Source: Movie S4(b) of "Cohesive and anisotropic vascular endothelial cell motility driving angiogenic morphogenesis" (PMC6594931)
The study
The authors culture pieces of mouse (C57BL/6) thoracic aorta in collagen gel with VEGF. Endothelial cells form a sheet around the explant and multicellular branches sprout from it. The authors film and track individual cells in the branches and compare their movements with a mathematical model.

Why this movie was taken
It belongs to the aortic sheet removal assay. On day 4 or 5 the explant and its cell sheet were cut away with a scalpel and replaced with fresh collagen gel, leaving branches without cells entering from the sheet. Movies S4(a) to (e) show different parts of such isolated branches. Single panel, greyscale fluorescence: SYTO-16, a live dye used to label endothelial nuclei. Confocal microscope, 10x objective. The methods give one image every 3 or 5 min; which applies here is not stated. No clock, scale bar or cut line is visible in the two frames seen, so the side of the removed sheet is unknown.

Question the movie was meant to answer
How do individual endothelial cells, and the branches they form, behave once the sheet is removed?

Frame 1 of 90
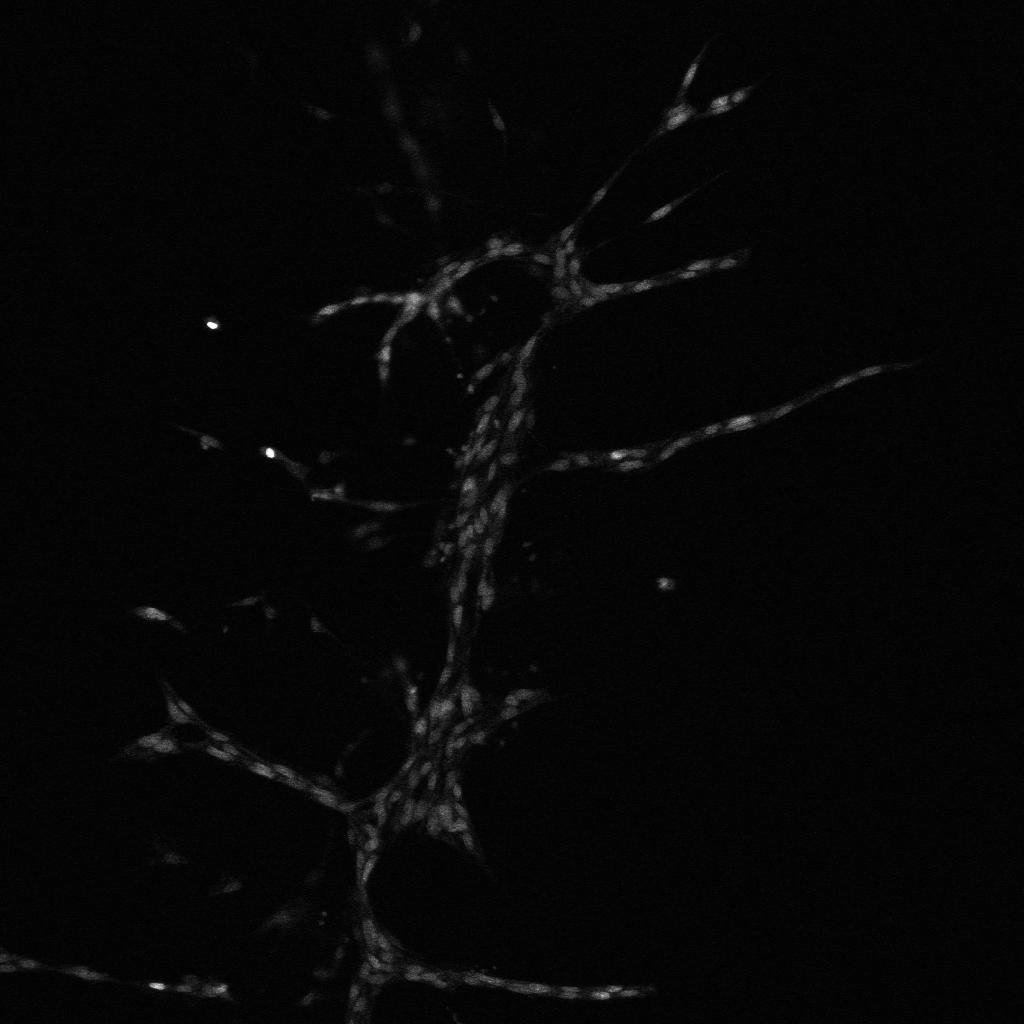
These endothelial cells form a branched, multicellular network that grew from mouse aorta into collagen under VEGF. In such sprouts, cells at the tips generally extend protrusions and pull on the matrix, while the cells behind stay attached by junctions yet move forward, backward and past one another. The parent sheet normally supplies more cells at the base. With the sheet cut away, the experiment asks whether the cells already in the branches can keep moving and elongating them, perhaps by redistributing or dividing, or whether growth needs that supply.

At this point the network is intact and well populated. The cells pack several abreast in the central trunk and at junctions, but line up in one or two files in the side branches, their SYTO-16-stained nuclei stretched along the branch axis. Several branches end in fine tapered processes, as expected of invading tip cells. One branch narrows to a strand with few nuclei behind a forked cluster at its end, so cell supply there may already be uneven. Elongated cells beside the trunk look detached, though they may connect outside the focal plane. A few compact, very bright bodies are probably condensed chromatin in dying cells, though mitosis is possible. A single frame cannot show direction of movement.

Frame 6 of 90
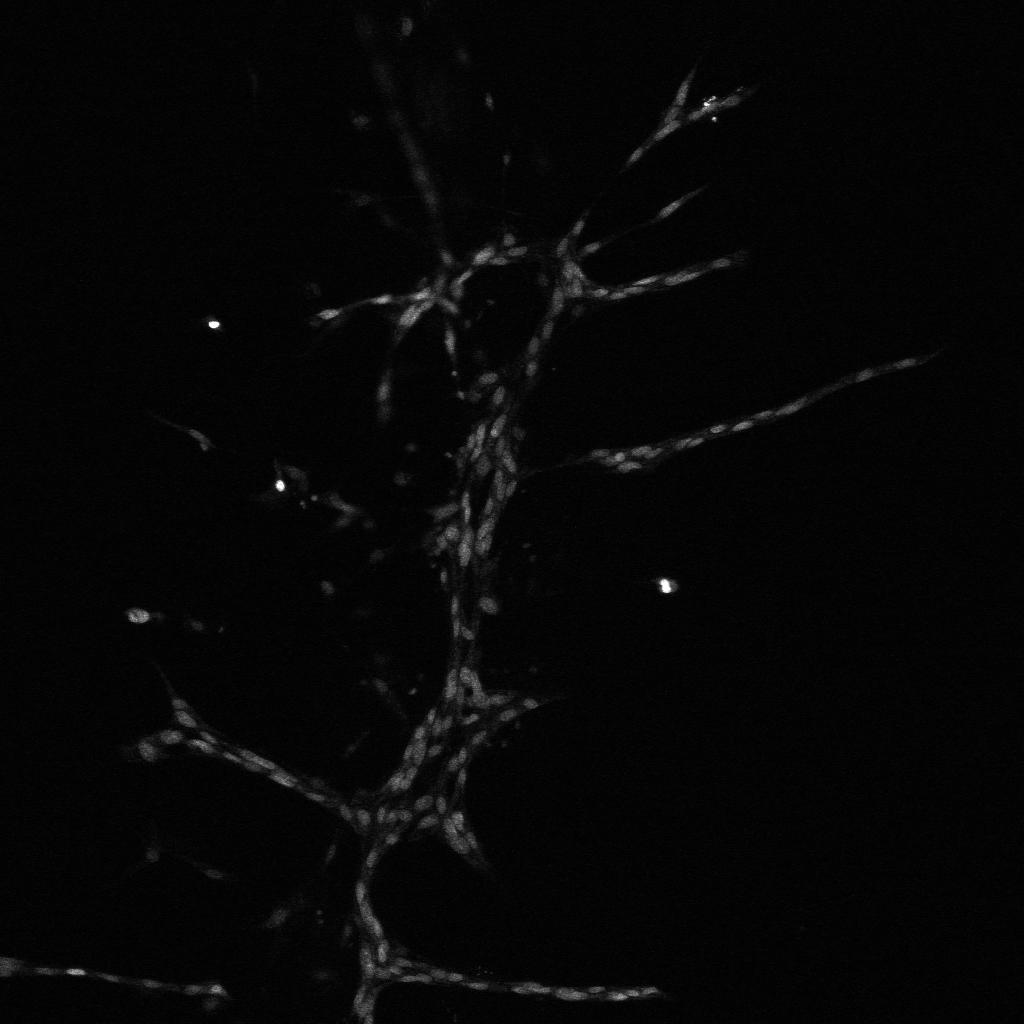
The endothelial cells keep moving without the sheet, and they travel both ways along the branches. In the lower branch cut by the field edge, one brightly stained nucleus slides about four nuclear lengths away from the tip, while the tip stays put. In the long branch beside the trunk, cells shift outward and the tip gains a little ground, but the base thins to a nearly nucleus-free strand, so elongation here probably uses cells already in the branch. Such travel would be very fast at 3 to 5 min per frame, so these frames may be more widely spaced.

Along the sparse strand to the forked cluster, a single nucleus travels outward and almost reaches the cluster, leaving bare strand behind it, while a cell in one arm of the cluster breaks into bright fragments, probably apoptosis. On the trunk's other side, a thin connection parts as one cell draws into the trunk. A cell advances from the upper-left junction toward the trunk. An isolated body brightens into two lobes, probably chromatin condensation in a dying cell, though division is possible.

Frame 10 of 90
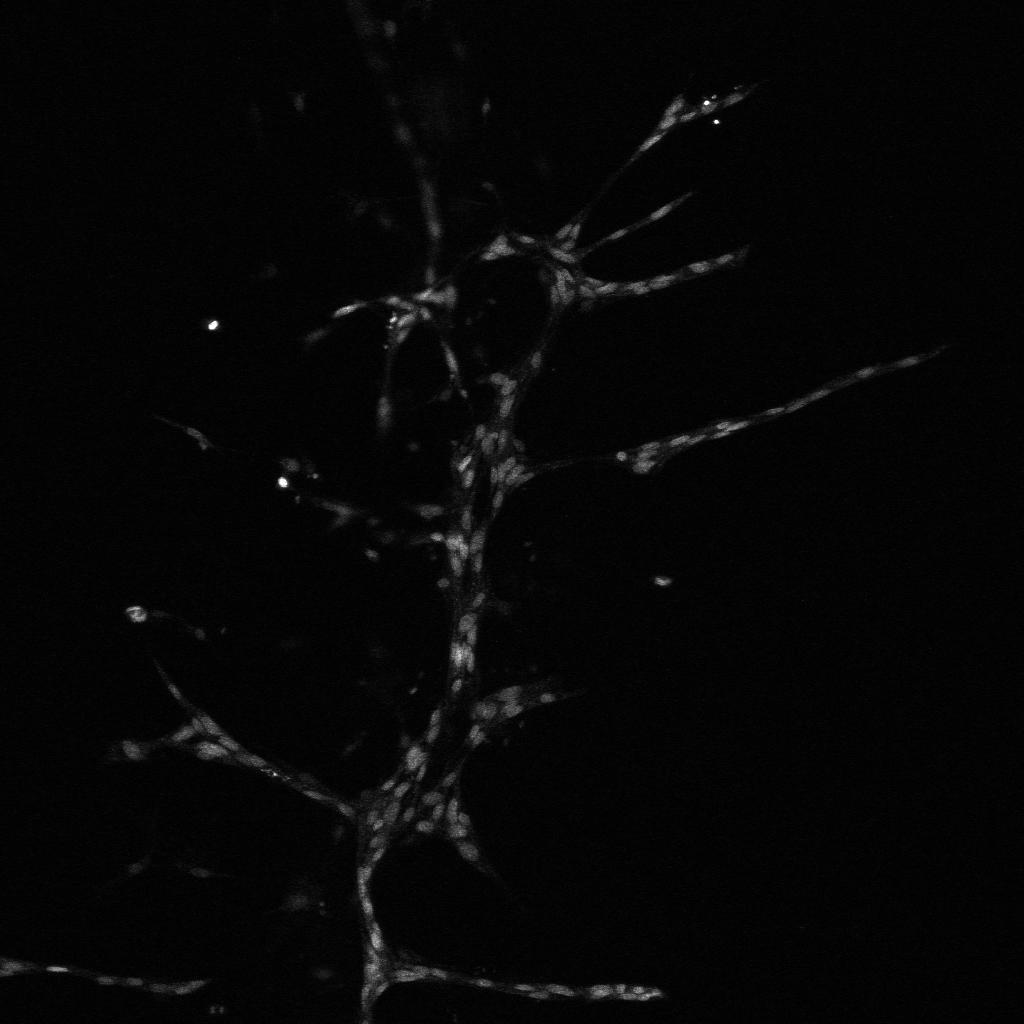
The endothelial cells are redistributing, so some branches stay populated while their connections empty. Cells at the base of the long branch move outward faster than its tip advances, shortening the nucleated column and lengthening the bare strand to the trunk, where trunk cells now gather. The link between trunk and upper junction also thins. At the forked cluster, the nucleus that crossed the strand has joined the others and one arm withdraws, so the neck behind is bare. Probably cells held by junctions pull on each other, and cohesive groups separate where no new cells arrive.

Two spurs on the lower trunk push their tips outward, while the lower branch's tip pulls back and its bright nucleus creeps further from it. Beside that tip, a round, fainter nucleus that has drawn away from the branch becomes two parallel bars, an anaphase figure. Cells near the branches can therefore still divide, although this one is too faint and detached to be called endothelial with confidence. A cell below the upper-left junction breaks into bright specks, probably apoptosis. The isolated two-lobed body abruptly dims without leaving two clear daughter nuclei, which favours death, although loss of focus could contribute.

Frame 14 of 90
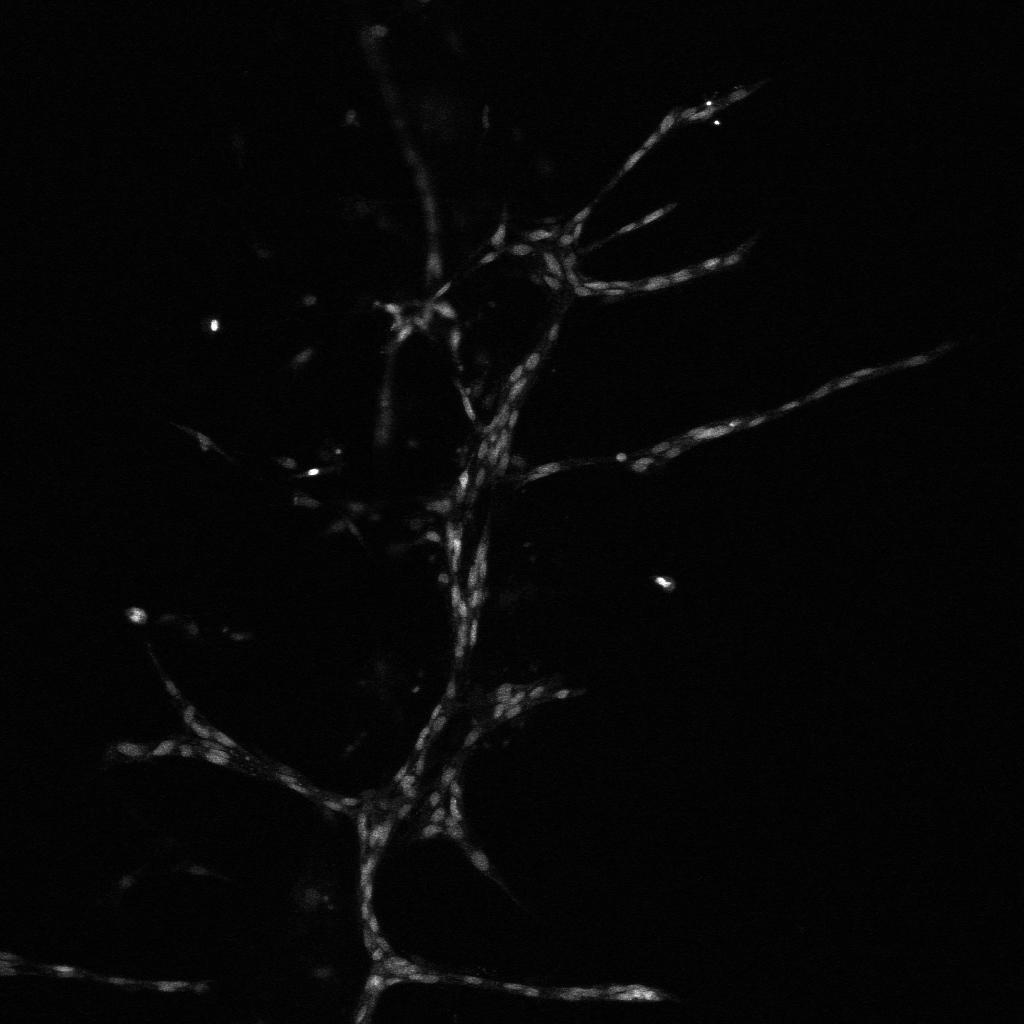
The trunk's endothelial cells now supply the links that were emptying, so the network is drawing on its own reserve. A cell leaves the trunk and stretches outward along the long branch's bare strand, while the rear of the nucleated column ahead barely moves. Others lengthen into a file up the thin link toward the upper junction. This weakens the idea that these groups were separating for good: the strands probably persist as tracks, with cells following neighbours through junctions and traction. As cells leave, the upper trunk narrows into aligned files.

The upper-left junction sends its leading cell down to meet the trunk, closing a probable new connection, and a second nucleus enters the strand behind it, while its outer arm retracts and leaves a cell behind. The upper junction's short middle branch also withdraws, and the forked cluster's rear cells start back along their strand, whereas the lower spurs still extend, so branch fate remains local.

The anaphase pair beside the lower branch separates into two small nuclei, which confirms the division. One leaves the field and the other settles against the branch tip. In other aortic cultures, pericytes divide on sprouts and their daughters migrate apart [PMC6770602], so these cells may be mural rather than endothelial. The isolated two-lobed body brightens again without separating, so its earlier dimming was weak evidence for death.

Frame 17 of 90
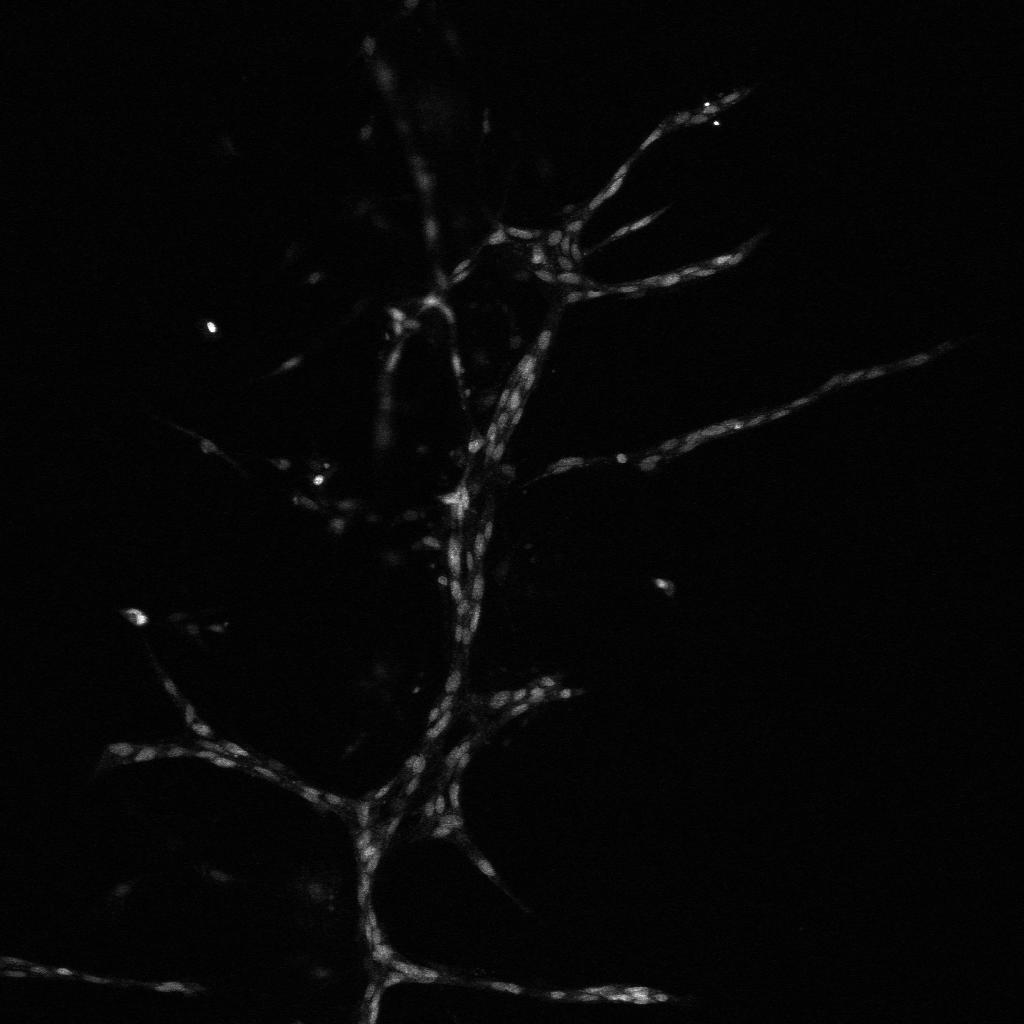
The endothelial cells close one connection while another weakens. The leading cell from the upper-left junction slides into the trunk's flank, confirming the contact suspected earlier. The second nucleus follows it halfway down the strand, and a third lies arched around the bend above, so this link carries a file of cells.

Trunk cells keep climbing to the upper junction. In the uppermost branch, nuclei now occupy the formerly sparse neck, but they have come back from the cluster at its end rather than up from the trunk, and the tip retreats slightly. The neck therefore fills by backward migration, which would not be expected to lengthen the branch. Another cell passes from the upper junction toward the upper-left one.

On the long branch, the trailing cell moves outward and its rear tapers away from the trunk, with no nucleus following, while the tip hardly advances. This tempers my last note: that branch may yet separate, though a thin process could persist unseen. The isolated two-lobed body dims again without dividing, so its brightness remains a poor guide to fate.

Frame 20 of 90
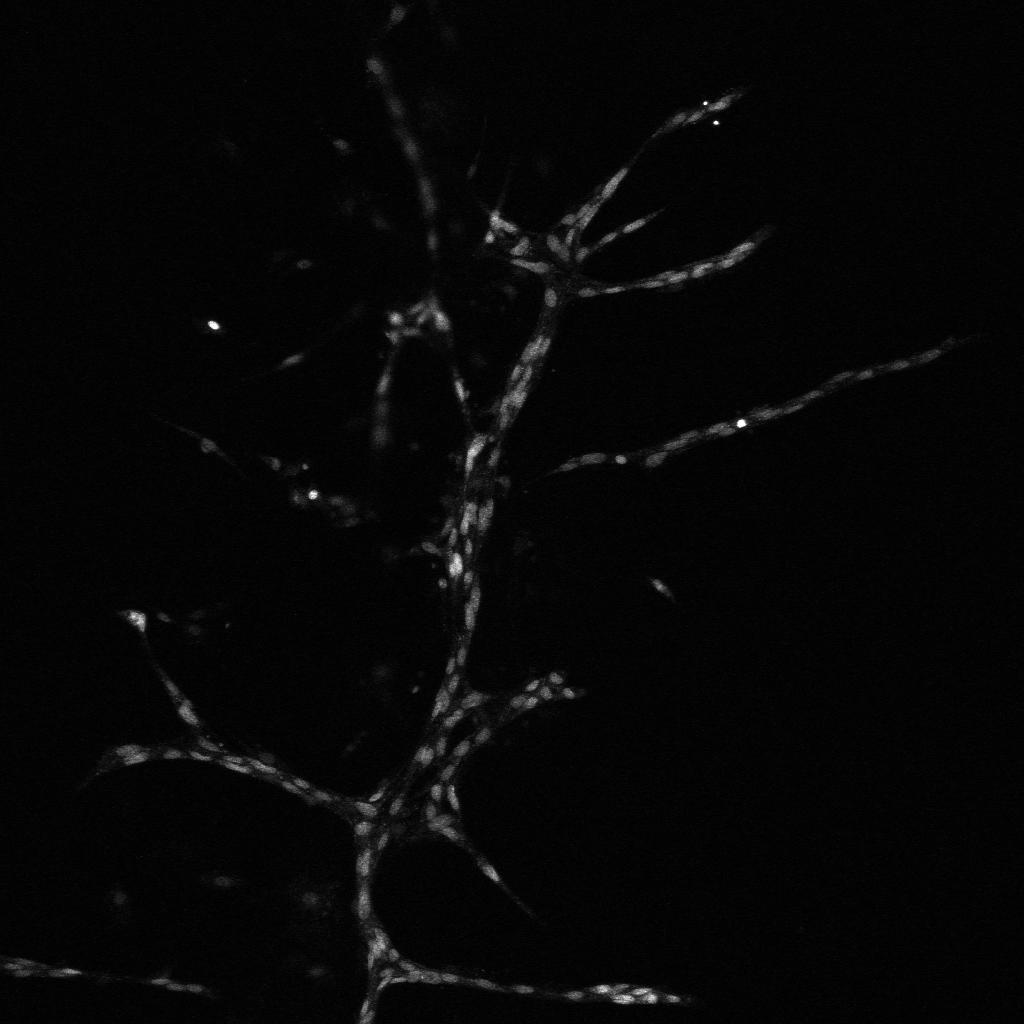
The endothelial cells undo one connection while reinforcing the groups at either end. The bridge between the upper and upper-left junctions parts: the cell in it, which I described as passing toward the upper-left junction, is drawn back to the upper one, where cells now form a blunt cluster with fine processes reaching outward. The arched nucleus also gathers into the upper-left junction, while the second cell in the strand below continues toward the trunk. Probably junctional pull won over weak matrix grip, although a thin cytoplasmic link could escape a nuclear dye.

Trunk cells keep climbing. In the uppermost branch, the cells returning from its outer end collect near the base, so its neck empties again behind them. The long branch's tip gains a little and its rear moves further from the trunk, supporting separation.

The lower-left group's upward arm reaches a bright solitary cell with its fine process, and that cell elongates into line with the arm, so this branch probably recruits a cell from outside. Within the long branch, one nucleus becomes compact and very bright, either early apoptosis or mitosis. The isolated two-lobed body lengthens into a spindle, which makes a living, detached cell more plausible.

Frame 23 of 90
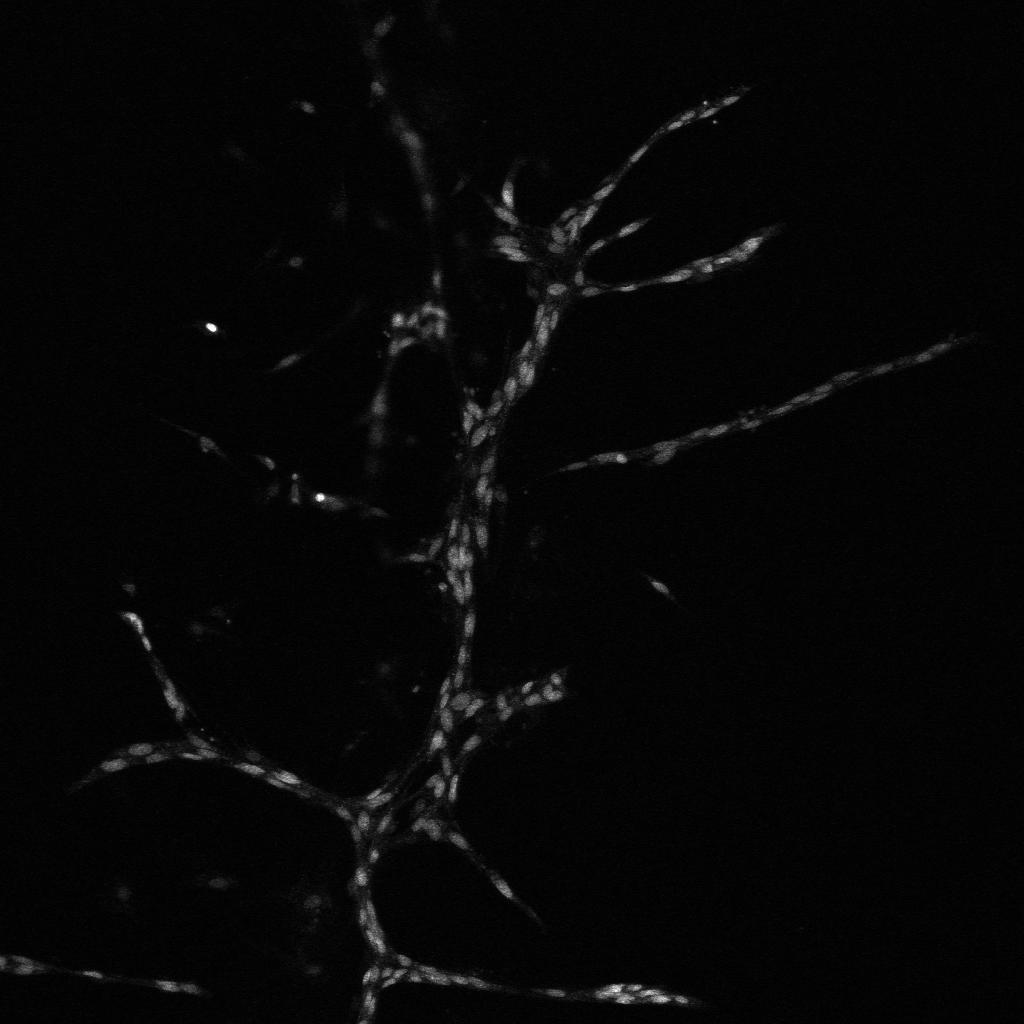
The endothelial cells continue to sort into the better-populated parts of the network. The second cell to come down from the upper-left junction reaches the trunk's flank, beside trunk nuclei that crowd up to meet it. No nucleus follows it, so this contact brought two cells to the trunk but leaves a nearly bare link. Other trunk cells climb to the upper junction, where the blunt cluster splits: one cell turns outward and stretches behind a fine curved process, while others stay packed at the base. A tip-like role has probably emerged here from cells recently pulled back.

Nuclei again string along the uppermost branch's neck, this time moving outward, so traffic there reverses. The rear nucleus of the long branch moves outward while the tip makes no clear gain, which compacts the column. The compact bright nucleus within that branch disappears abruptly, leaving small specks and no daughter pair, which favours apoptosis. Its neighbours remain aligned across the site, so this loss does not break the branch.

The solitary bright cell now forms the end of the lower-left upward arm, with nuclei filling the arm behind it. Left of the trunk, a separate cell group stretches toward it, possibly beginning another connection.

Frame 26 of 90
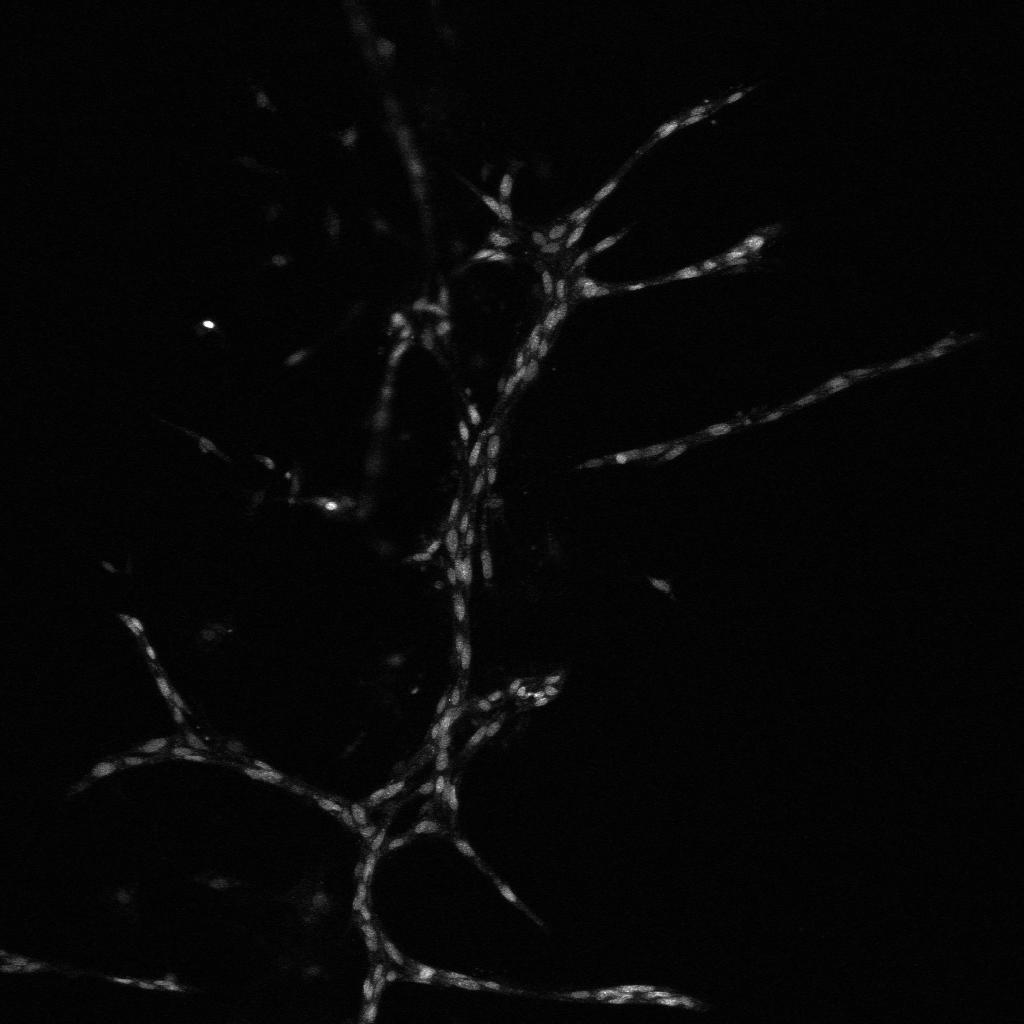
The endothelial cells start to rebuild a bridge they had abandoned. At the upper junction, a cell in the blunt cluster turns toward the upper-left junction and stretches an arched process across the gap, though contact is not clear. The bridge's loss at frame 20 was therefore probably not final. On the trunk's flank, the cell that has just come down from the upper-left junction stops and turns, with a trunk cell in line below it, so arriving at the trunk does not commit it to staying.

Trunk cells travel in opposite directions side by side: some climb toward the fork while one at the edge slides down past its neighbours. Junctions here evidently allow cells to slip past each other. Above the fork, the file thins as its cells move ahead of those following, so supply comes in pulses.

The group left of the trunk meets the descending, partly out-of-focus arm of the upper-left junction, forming one bent strand, although different depths could mimic contact. The long branch's rear again moves outward with little tip gain. The short middle branch withdraws, whereas the branch below it, crowded by nuclei streaming outward, starts a second process at its tip.

